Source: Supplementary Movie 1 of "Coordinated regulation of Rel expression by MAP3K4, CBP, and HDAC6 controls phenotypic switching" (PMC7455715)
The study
The authors use cultured mouse trophoblast stem (TS) cells, isolated from blastocysts, to study how cells switch between epithelial and mesenchymal states. They compare wild-type cells with cells carrying kinase-inactive MAP3K4 (known from earlier work to be in an intermediate state between the two), and test what the NF-κB family members REL and RELB do when expressed in the mutant cells.

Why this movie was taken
It is the wild-type reference for a set of live-imaging movies of mutant cells without or with induced REL, or expressing RELB. Unmodified wild-type TS cells were grown on 6-well tissue culture plastic at 37 °C and 7% CO2. Single panel, phase contrast in greyscale, no fluorescent marker. 20X objective, 3 x 3 fields stitched together; stated interval 5 min for 28 h. The printed clock (h:min:s) runs from 0:00:00 to 27:39:12, which over 297 frames averages about 5.6 min per frame. Scale bar 300 µm.

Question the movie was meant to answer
How do wild-type TS cells behave over about a day in culture, in position, shape, number and contact with their neighbours?

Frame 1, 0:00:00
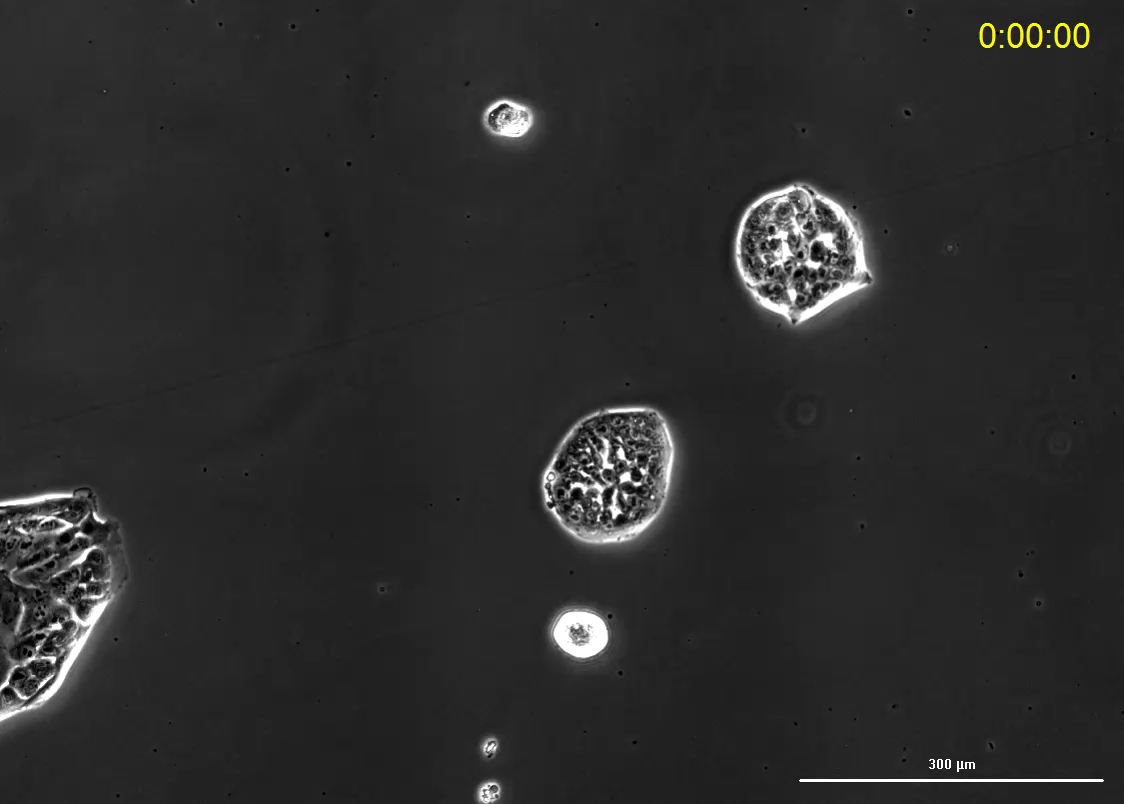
Wild-type TS cells are epithelial stem cells, and here they are living as tight, separate islands. They descend from the trophectoderm, the blastocyst's outer layer that builds the placenta. In other work, FGF4 maintains their undifferentiated state (PMC2744875) and E-cadherin supports their tight epithelial colonies (PMC5998911); when they differentiate into invasive trophoblast they loosen these contacts and become motile. MAP3K4-mutant cells have gained mesenchymal traits and invasiveness (PMC11787431), so this movie sets the baseline: do normal cells stay together, where do they move, and do they multiply?

At the start, two colonies about 130–150 µm across each pack dozens of cells inside a smooth, phase-bright rim, with no cells scattering from them. That rounded outline suggests tension shared around the margin, probably by linked actin cables, though nothing here labels actin or cadherin. One colony is drawn into two short points, likely local adhesions or protrusions resisting that tension. The larger colony, cut by the field edge, holds flatter, more elongated cells and spreads a thin, lamella-like sheet at one corner, so cohesion does not exclude edge motility. The small bright bodies between colonies are probably poorly spread cells or small clusters; one frame cannot say whether they are dividing, dying or attaching.

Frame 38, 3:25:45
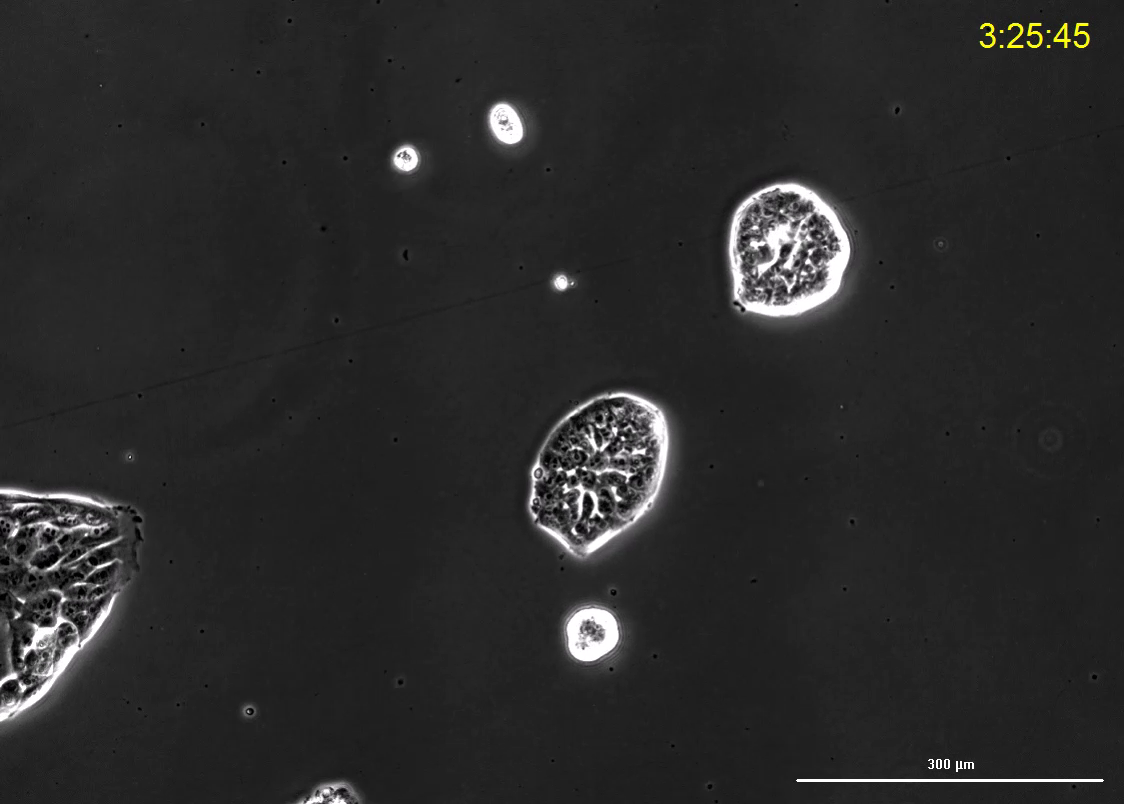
The TS colonies hold together while their margins keep remodelling, so the epithelial state here is cohesive but not static. The colony with two points withdraws both within about 1.7 h and rounds up under a brighter, thicker rim. This probably means the local adhesions let go and edge tension pulled the tips in, leaving a taller margin. Its neighbour does the opposite, lengthening from about 155 to 175 µm at unchanged width as one end gradually draws into a point. No cell detaches there, suggesting the edge cells advance while still joined to those behind. The bright clefts inside both colonies rearrange, consistent with cells shifting and changing height within the group; these tall interiors hide any divisions. The large colony's lamella-bearing corner creeps outward by roughly 25 µm over the plastic, once the slow drift of the plate across the field is allowed for.

Several small bodies come and go too abruptly for crawling, so many of those I listed earlier are probably floating cells or clumps. The compact, round cluster and one smaller bright body persist. The cluster shifts only about 20 µm, the smaller body about 10 µm or less, and both stay unspread.

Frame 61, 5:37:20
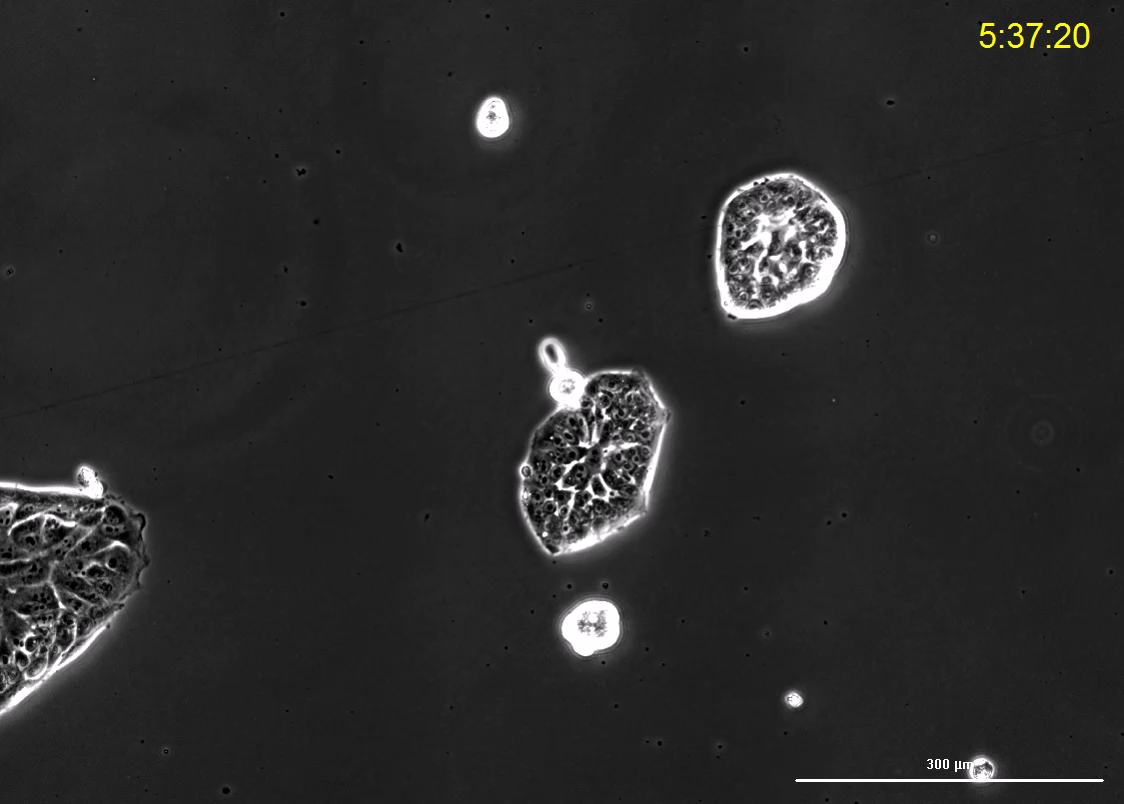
The TS colonies are now spreading as cohesive sheets, mostly by flattening. The middle colony lengthens from about 175 to 200 µm, while its smooth, bright rim thins and becomes a polygon of short points joined by nearly straight edges. Its margin cells are probably gripping the plastic at several sites, with tension carried between them. Two hours is short for growth alone to explain this, and thinner margins and clearer nuclei fit flattening, although some divisions may be hidden. The neighbour that had rounded up also enlarges, covering about a sixth more plastic, and pushes out a brief point that withdraws within about half an hour, so its rounding was a phase, not a commitment. At the large colony's leading corner, cells now lie close behind a ruffled edge that has advanced roughly 10–15 µm.

No cell leaves these colonies. The looped, heavily blebbed body now touching the middle colony drifted in; it is probably a damaged or dying cell, and nothing yet shows that it has attached. Other floaters touch and leave, so contact alone does not mean joining.

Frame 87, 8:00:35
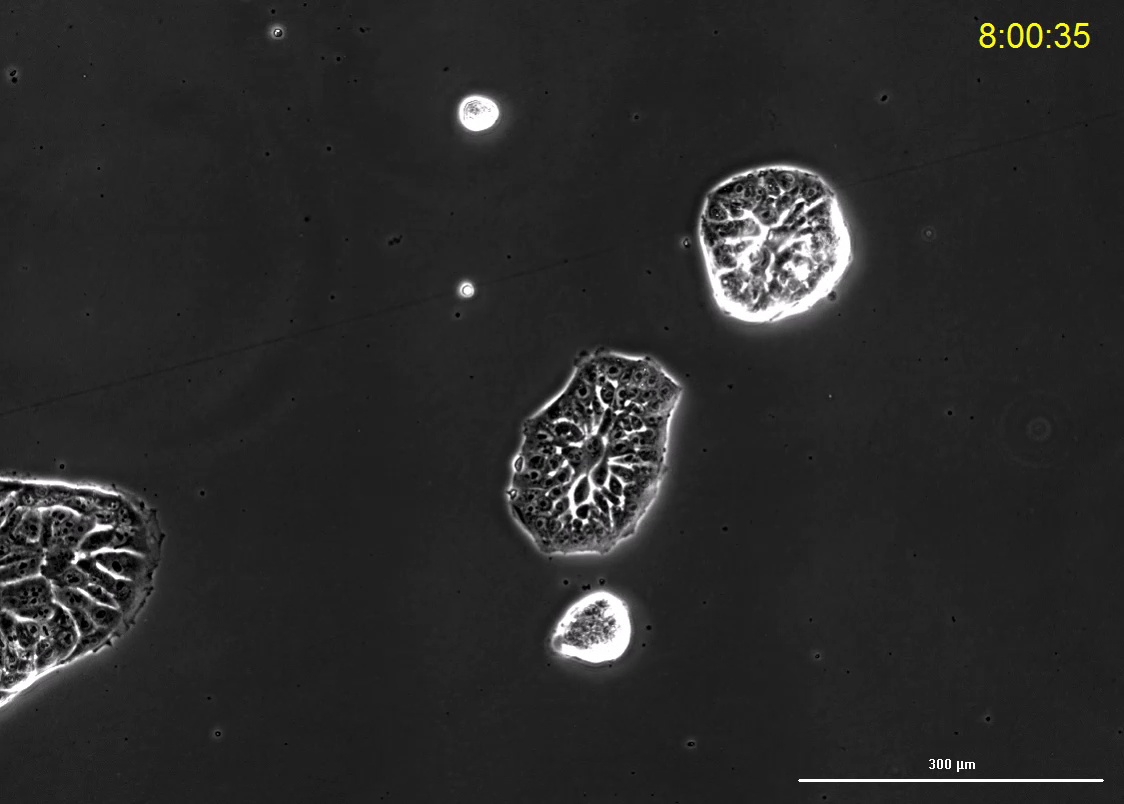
The TS colonies keep spreading outward as joined sheets, and the pull now seems to reach their interiors. The middle colony lengthens from about 200 to 225 µm while its width stays near 150 µm, gradually, with a thinner rim and small points separated by concave arcs. Inside it, and behind the large colony's front, which gains about 20 µm, cells and bright clefts become more radially aligned. Margin cells gripping the plastic are probably stretching the neighbours joined to them. The clefts could mark height differences or narrow gaps, and phase contrast cannot separate these. The rounder colony widens by roughly 20 µm but keeps a thick, bright rim on one side, so its edge is flattening unevenly.

Cells also multiply inside the sheet. In the large colony a dark, spindle-shaped cell shows a plate across its middle at about 7:37 and is two adjoining cells by 7:43, both still in place.

The compact cluster stays rounded until after 7:37, then draws out one point by 8:00, probably a first adhesion or protrusion. No cell leaves the colonies, and the blebbed body floats free of the middle colony by 6:17 without visibly disrupting its margin.

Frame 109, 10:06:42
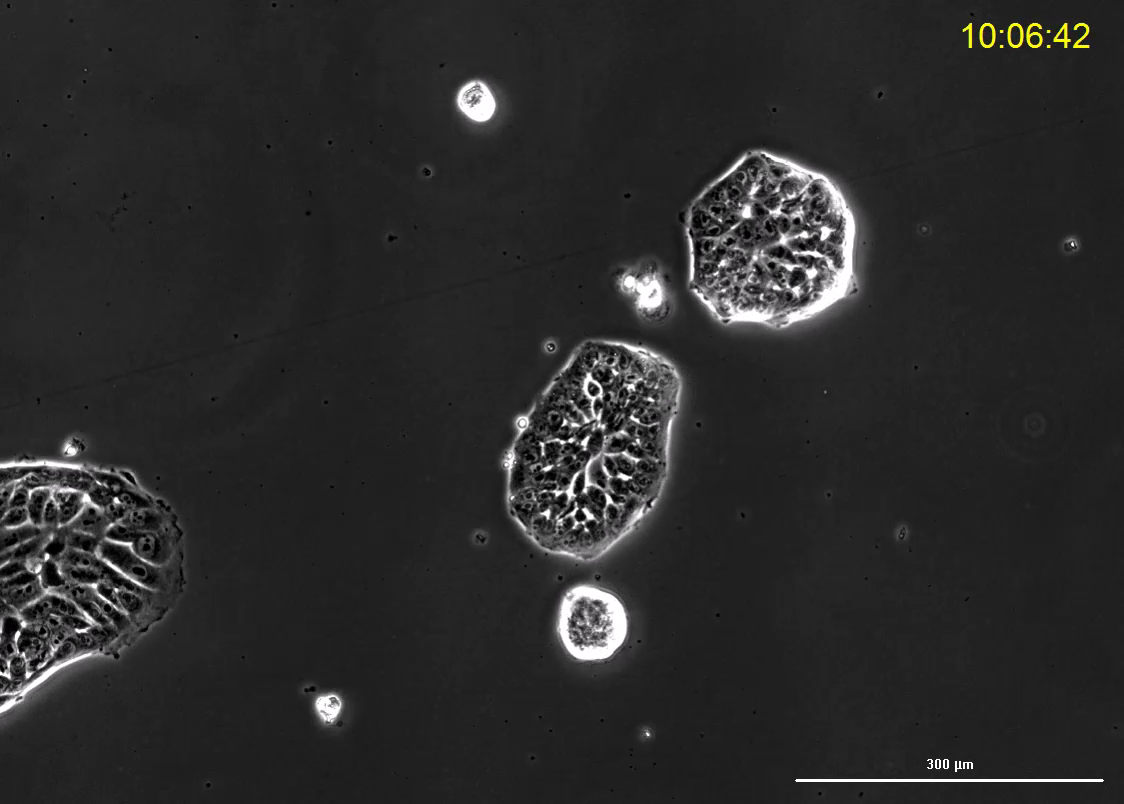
The rounder TS colony now joins its neighbours in spreading as a sheet. It grows from about 165 to 185 µm across, its once thick, bright rim thins around much of the margin, and between about 9:26 and 10:06 its circular outline becomes a polygon. Margin cells have probably gained several grips on the plastic, and clearer nuclei across the colony fit flattening. Growth contributes too: one of its cells rounds up and splits into two ringed daughters at about 9:38, and both stay in the sheet. The middle colony broadens by roughly 15 µm but gains only about 5 µm in length, as parts of its scalloped flank fill out, suggesting cells between the anchored points catch up. The large colony's front gains about 20 µm, with elongated cells still joined behind it.

The compact cluster withdraws its point by 8:23 and stays rounded, so that was a probe rather than lasting attachment. A bright patch inside the middle colony from about 8:40 to 9:03 is gone by 9:26 without leaving daughters; it is more likely a widened cleft or a rounded, dying cell than a mitosis. A floater that reaches this colony's flank by 8:40 stays unspread, and no cell leaves any colony.

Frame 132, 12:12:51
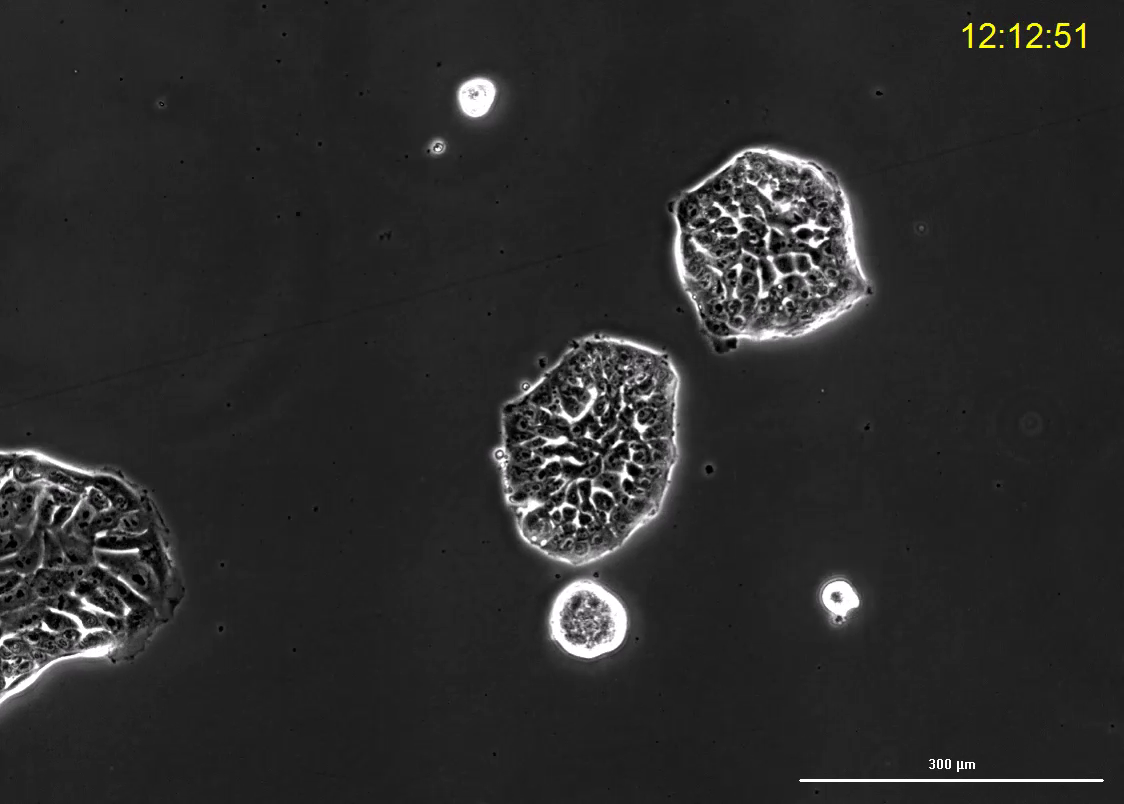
The rounder TS colony now spreads fastest, pulling on a few strong corners. It widens gradually from about 185 to 205 µm, and its margin thins. Two corners lengthen with dark, thin tips, while the edges between them stay nearly straight or bow inward. Margin cells probably grip the plastic there while tension crosses the intervening cells. Much of the gain must be flattening, because two hours of division would add few cells.

Division is nevertheless going on: in the middle colony a cell rounds up from about 10:52, shows a plate across its middle, and separates into two by 11:15, and a cell of the rounder colony does the same at about 12:12. The middle colony's outline slows, filling out one flank. Its radial clefts hold until about 11:27, then become more winding, so neighbours are probably still shifting or changing height inside the intact sheet. The large colony's front makes little net gain, so its advance is intermittent.

The compact cluster grows only slightly, to about 85 × 80 µm including its rim, and does not spread; its gap to the middle colony narrows to roughly 13 µm, still unjoined. A looped body touches that colony at 11:27 and is gone by 11:50. No cell leaves any colony.

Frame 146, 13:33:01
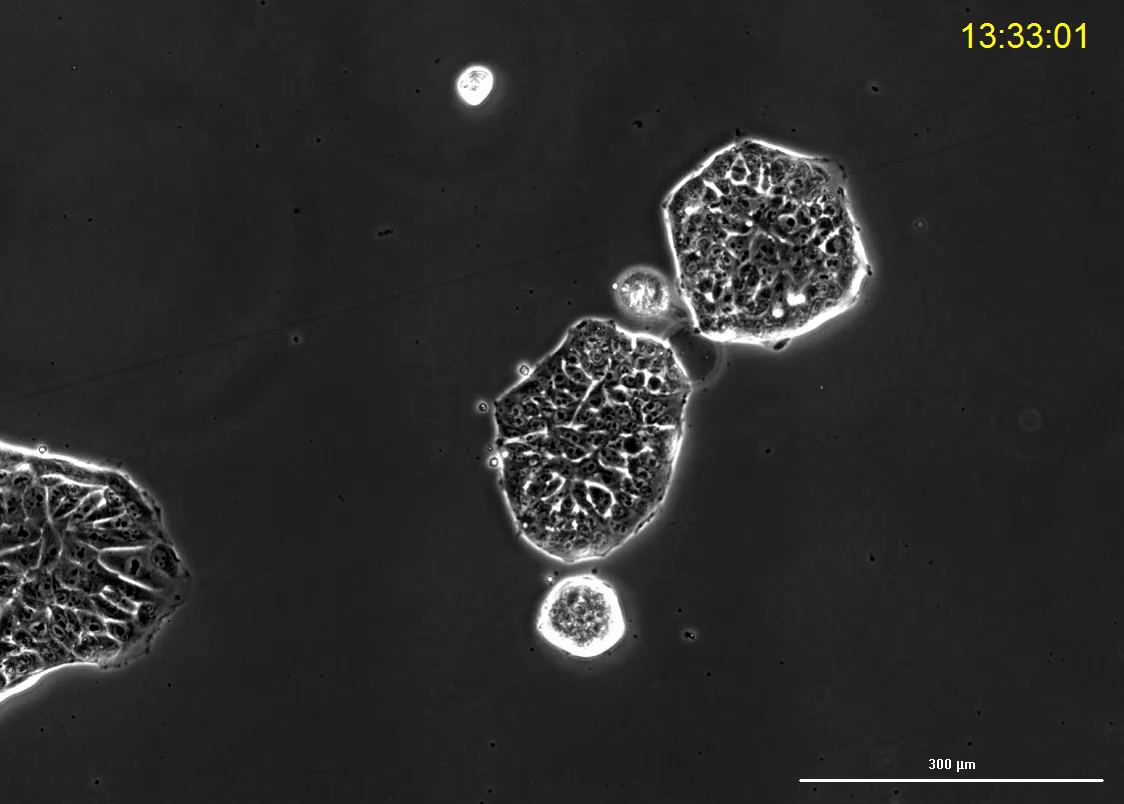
The TS colonies keep spreading, but the anchors they pull on are temporary. The rounder colony withdraws both long corners I treated as strong grips: the one facing its neighbour turns bright and blunt from about 12:41, and the far one pulls in by 13:21. The colony still ends slightly larger, about 205–220 µm across, as a hexagon with shorter points. Margin cells probably release and remake adhesions while junctions keep the sheet whole, so losing one grip costs little area.

The middle colony grows more, to about 240 × 190 µm, extending toward that neighbour and narrowing their gap to roughly 25 µm. The large colony's front gains only 5–10 µm, with elongated cells fanned behind it. One of those cells carries a sharp dark plate for about 20 min and separates into two at about 12:24, so cells divide while held in the stretched fan. The compact cluster widens to about 95 µm and develops corners from about 12:52, probably its first lasting grips, though its thick, bright rim shows it is still tall.

The granular body and its thin-walled vesicle now between the colonies drifted about 250 µm in 12 min, so they are no cellular bridge. No cell leaves a colony.

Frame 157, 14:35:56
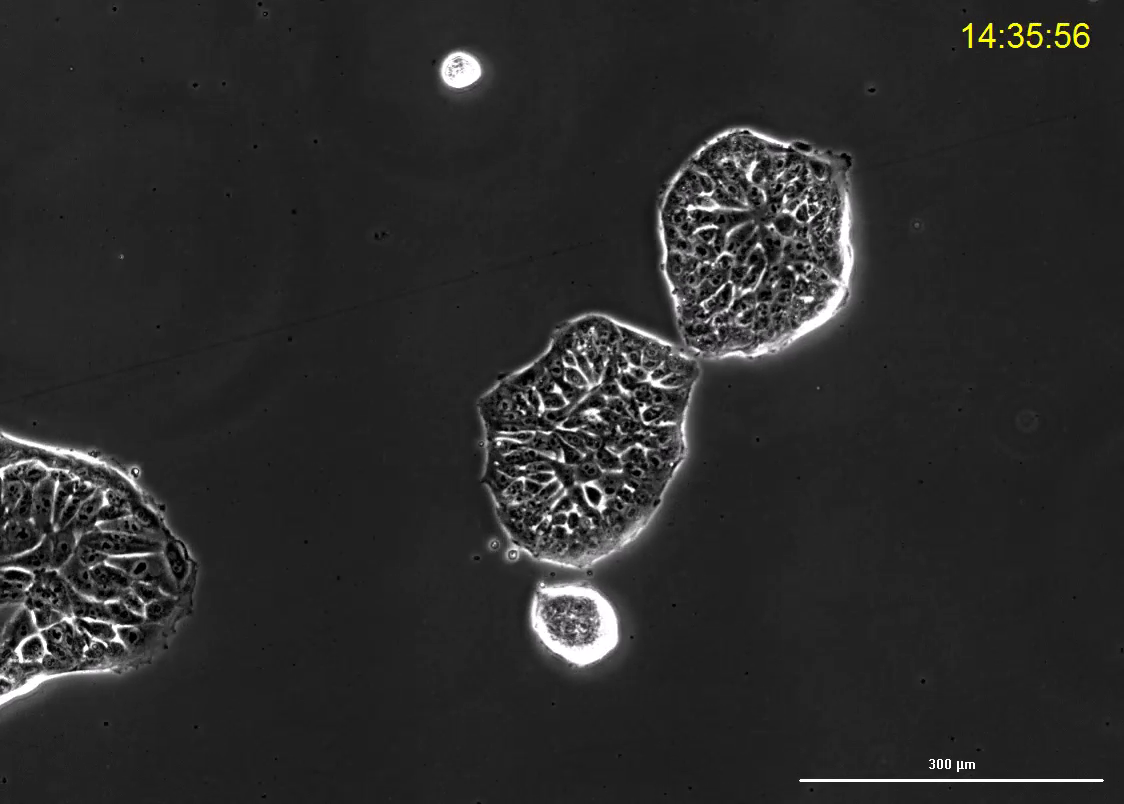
The two smaller TS colonies have now met, corner to corner, because both advanced across the gap. The rounder colony's near corner moves about 20 µm and the middle colony's about 10–15 µm; a sliver remains at 14:24 and closes by 14:35. Their outlines now touch at one point. E-cadherin junctions could form there, but phase contrast cannot tell a junction from simple abutment.

The rounder colony lengthens toward its neighbour, to about 230 µm, while narrowing to about 190 µm as its far flank pulls in. Its cells and clefts, winding at first, settle from about 13:55 into a rosette around the centre, so the sheet is probably being stretched outward from several margins. The middle colony grows to about 250 × 215 µm, and its edge beside the contact becomes nearly straight, suggesting tension. The large front gains 10–15 µm.

The compact cluster stays tall, and its gap widens slightly, so I called its grips lasting too soon. No cell leaves any colony.

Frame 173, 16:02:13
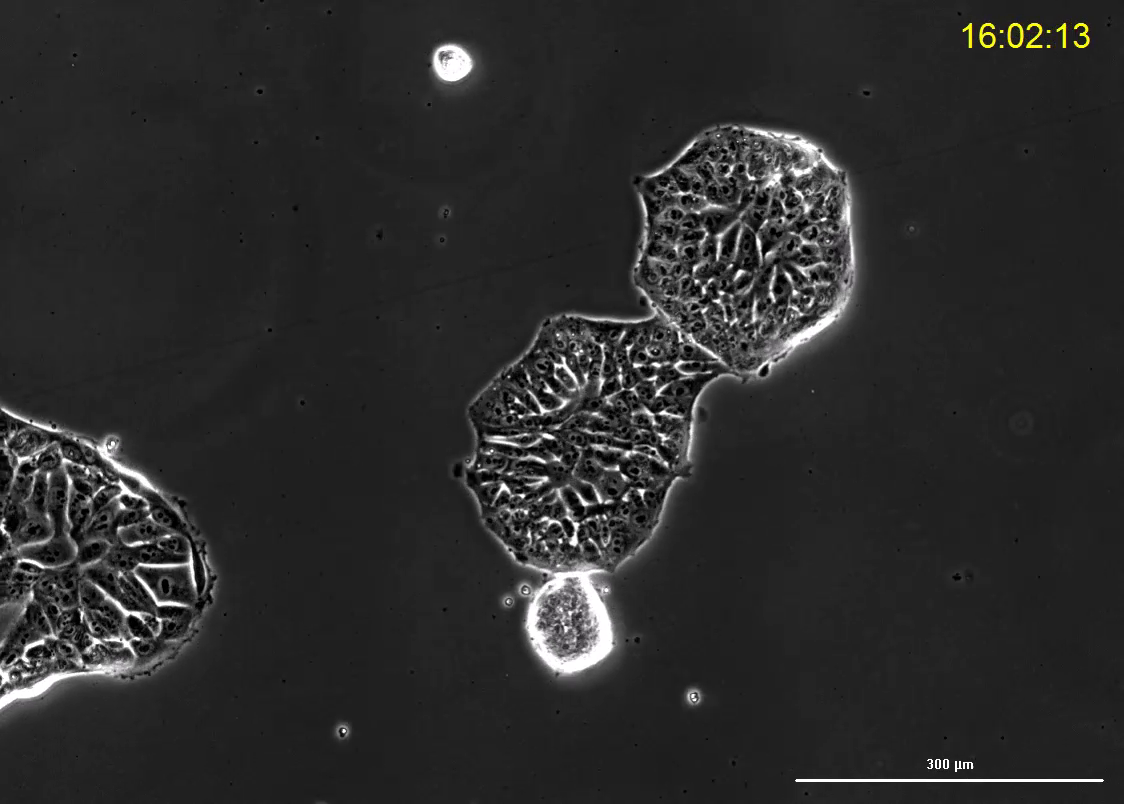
The two smaller TS colonies are now zipping together, turning a corner touch into a shared border. Their contact lengthens steadily from a point to about 55 µm by 15:16 and 100 µm by 16:02. Cells of the middle colony elongate toward it, while the free margin beside it is drawn into a smooth concave arc. This fits new E-cadherin junctions spreading along the meeting edges and tension carried across the join, and makes simple abutment less likely, though nothing here labels junctions. A line still separates the groups, so I see joining but no mixing. The rounder colony meanwhile widens to about 215 µm, its free margin scalloped between several points. One of its interior cells rounds up and splits into two at about 15:10, so growth continues during the fusion.

The compact cluster reaches the middle colony by about 15:16 and lengthens along that axis, yet keeps its thick, bright rim, so it touches without spreading. The large front gains roughly 25 µm. A bright body inside the rounder colony at 15:33–15:44 is gone by 16:02; no daughters appear, so it is more likely a dying cell, a gap or a floater than a mitosis. No cell leaves any colony.

